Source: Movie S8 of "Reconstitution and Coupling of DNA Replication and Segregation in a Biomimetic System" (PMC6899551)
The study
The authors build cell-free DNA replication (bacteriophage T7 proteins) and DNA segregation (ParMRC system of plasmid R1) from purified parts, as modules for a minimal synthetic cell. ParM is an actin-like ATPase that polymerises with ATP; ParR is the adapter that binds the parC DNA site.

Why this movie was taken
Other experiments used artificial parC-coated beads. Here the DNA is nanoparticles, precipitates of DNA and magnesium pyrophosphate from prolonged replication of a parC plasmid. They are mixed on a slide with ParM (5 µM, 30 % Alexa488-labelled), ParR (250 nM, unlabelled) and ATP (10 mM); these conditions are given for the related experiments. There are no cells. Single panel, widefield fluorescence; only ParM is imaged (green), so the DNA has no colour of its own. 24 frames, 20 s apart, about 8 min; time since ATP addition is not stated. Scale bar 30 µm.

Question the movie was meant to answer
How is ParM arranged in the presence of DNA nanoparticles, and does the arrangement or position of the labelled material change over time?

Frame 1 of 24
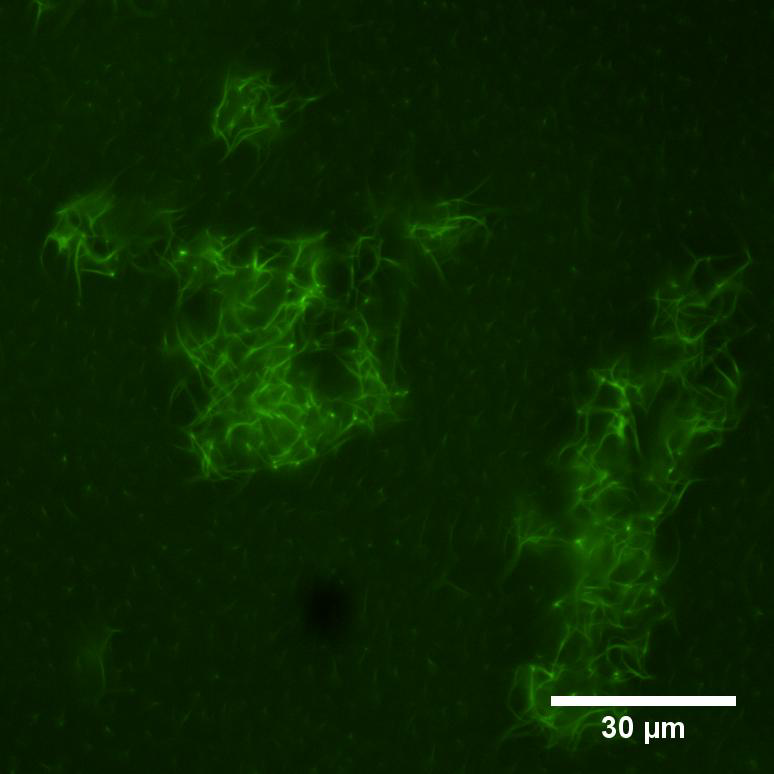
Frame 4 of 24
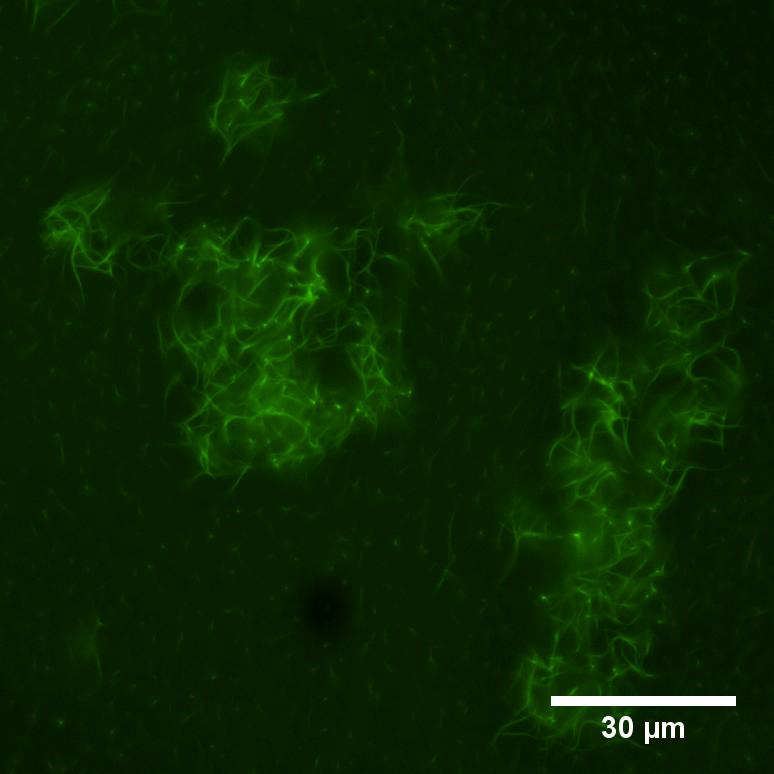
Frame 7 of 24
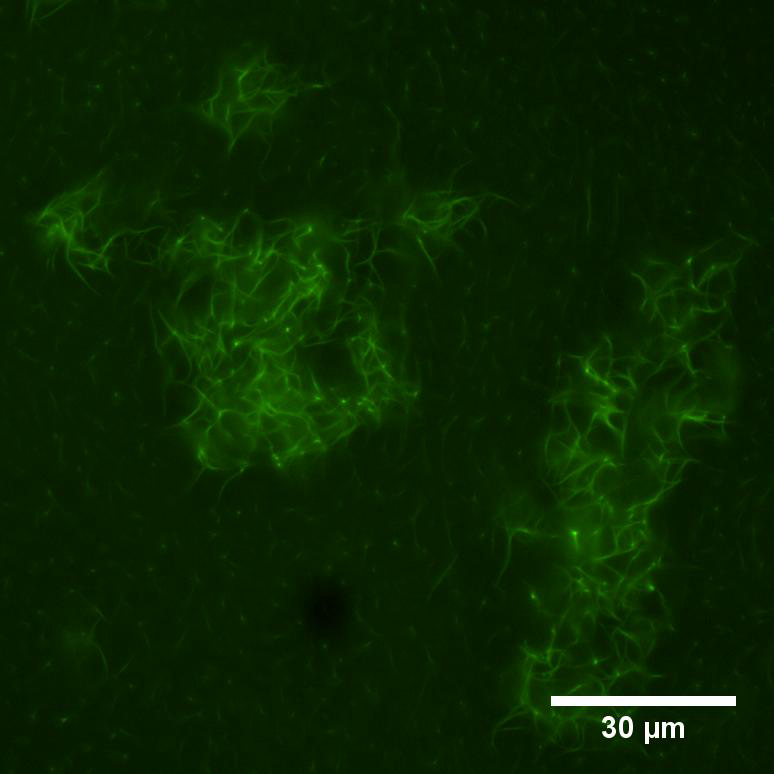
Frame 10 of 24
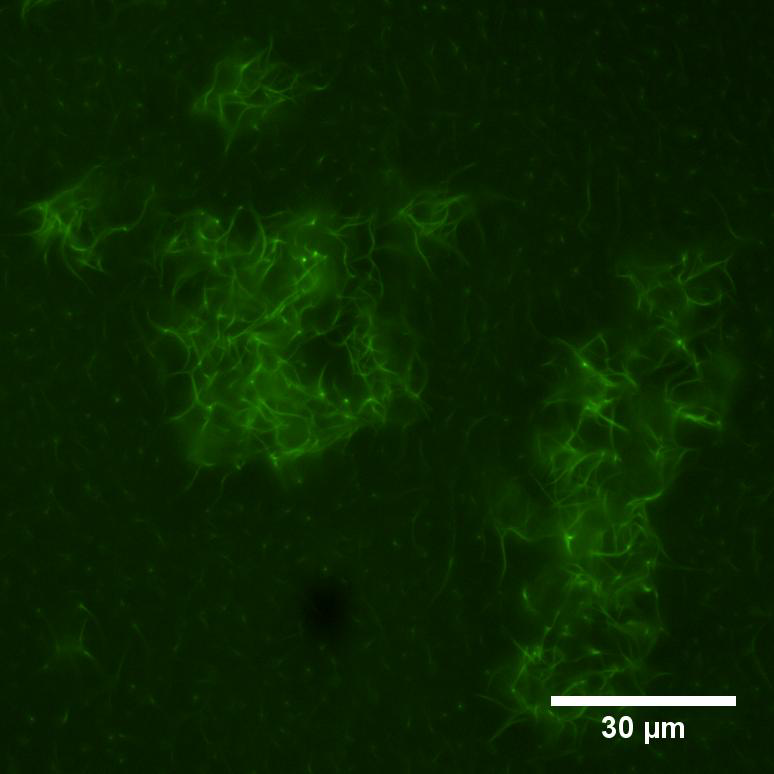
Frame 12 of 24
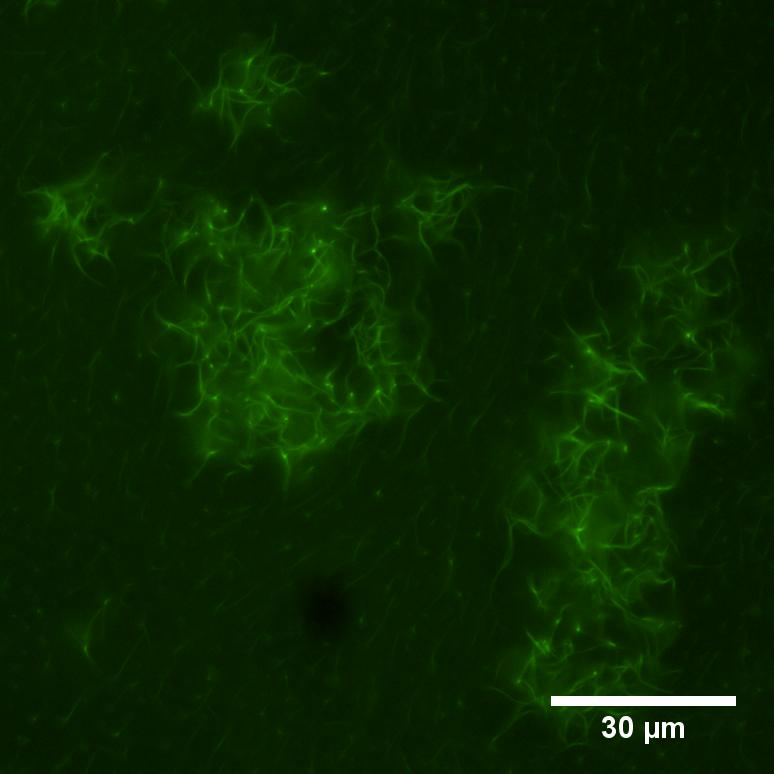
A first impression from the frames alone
ParM meshes swell from within at a near-constant rate through every drift phase, without splitting into two poles. Seen: tracked flanks of the square mesh go from about 36 to 43 µm apart and its upper and lower edges from about 32 to 40 µm, while most junctions stay recognisable. The spreading continues during upward drift, the surge, the pause (frames 16-19) and the return drift. Established: ParR-parC-bound ParM ends elongate and antiparallel filaments push plasmids apart. Inference: particles with many parC sites may act as both motor anchor and crosslink, so many pairwise pushes add up to an extensile gel that swells. If displacement rises linearly with distance from the mesh centre, growth is distributed throughout and not confined to the rim.

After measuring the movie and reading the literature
ParM mesh stretches from within, staying connected
In all four large clumps measured in two movies, DNA particles joined by bacterial ParM filaments spread apart from the inside as well as at the edge, and none sorted into two ends.

What drives the spreading is untested: there is no expanding mesh without ParR or parC, no z-stack, and DNA is not imaged in S8. What is seen is the spreading itself. All four large meshes in S8 and S7 stretch in 23 of 23 steps, and the S6 mesh in 16 of 16.

In the square mesh, tracked patches move apart by 20 % in x and 23 % in y over the movie, through upward drift, surge, pause and return. The method returns zero on shifted images and about the right value on dilated ones. The inner 12 um stretches at 1.09 % per frame and the outer part at 0.86 %, so this is not rim growth. Speed levels off beyond about 14 um, which an evenly dilated test mesh does not do; the field is distributed but not strictly linear. The interiors of both S7 meshes also stretch.

The claim of a near-constant rate must be narrowed to the square mesh, 1 of 5. The elongated mesh speeds up midway and widens far more than it lengthens (32 against 9 %); S7 and S6 slow down. Small satellites show no consistent expansion, and many junctions rearrange.

Whole-field stretching is ruled out because neighbouring bodies hold their distance: ratios 0.99 and 0.95 in S8, 1.02 in S7.

The likely cause is many bundles lengthening between DNA nodes. The best support is bead movie S2, where linked clusters open as the bundles between beads lengthen and bow, although measured node spacing there did not clearly grow. Fig. 2F shows that a single spindle elongates fast enough. Against it, mesh fluorescence in the S8 square does not rise (0.97-0.99), while S7 rises to about 1.2 and 1.1. A thick clump flattening on the glass therefore remains possible. Labelled DNA with a z-stack would separate the two.

The paper already reports a dense dynamic meshwork that pushes and disperses nanoparticles, and explains why bipolar spindles are not seen; Fig. 6C shows one enlarging. It gives no velocity field, rate or radial profile in what I read. Expansile disordered networks are treated in theory and motor-driven ones are known (abstracts). What remains is a measurement: a modest, motor-free example of a known kind.

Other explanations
1. Thick clump flattening, settling or passively loosening: about 20 % as main driver. For: S8 fluorescence nearly conserved and fine contrast down about 23 %. Against: S7 gains fluorescence and S2 shows bundles lengthening between nodes. Not excluded; needs a z-stack.
2. Drift or shear stretching the mesh: about 5 %. Drift reverses without changing the sign of strain, and synthetic shifts give zero strain.
3. Whole-field magnification or diverging flow: below 3 %. Separate bodies do not recede as a global dilation requires: square-top distance ratio 0.99, square-elongated 0.95, against about 1.2; S7 left-right 1.018, against tracked strains of 0.24-0.35. The dark spot stays within 3 px, though it may be on the optics.
4. Rim growth only: rejected for the square and S7 meshes (interior fits); not excluded for the elongated mesh.
5. Threshold or bleaching artefact: rejected; strain comes from tracked texture and passes synthetic controls.

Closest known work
NEAREST: PMC6899551 (source, opened): same meshwork, same pushing and dispersal, same stated reason for no bipolar spindle. Left as new: the measurement that interior and rim both stretch, its rate, and that neighbouring bodies do not recede.
PMC5615920 (opened, passages): theory of when disordered filament networks contract or expand, with buckling cancelling expansile stress; motors and crosslinkers in simulation, not polymerisation from DNA nodes.
PMC11164925 (opened, passages): ParMRC segregating DNA to two poles in vesicles, filament growth about 27 monomers/s; no swelling mesh in the passages read.
PMC7846802, PMC9617906 (abstracts only): extensile actin clusters and microtubule elastomer, motor-driven.
PMC5207775 (abstract only): asters expanding as travelling waves.
Searches found no quantified ParM-network expansion, but the classic ParM papers did not come up, so this absence is weak.

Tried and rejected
Near-constant rate as a general rule: rejected, 1 of 5 meshes. Strictly linear radial field: rejected by the masked synthetic control. Thresholded outlines: disagreed with tracking because satellites merge and dimming shrinks the mask. Edge profiles averaged over four frames at each end gave 13-19 %, below the tracked 20-23 %. Texture correlation length did not change (0.99), but mostly reads filament width. S2 node spacing gave no support. Satellite strain too noisy. Linear and exponential growth cannot be told apart at 20 % strain. A first S6/S7 run returned nothing and was redone. Background-flow tracking gave near-zero net motion but was not validated on free dots, so it is not used.

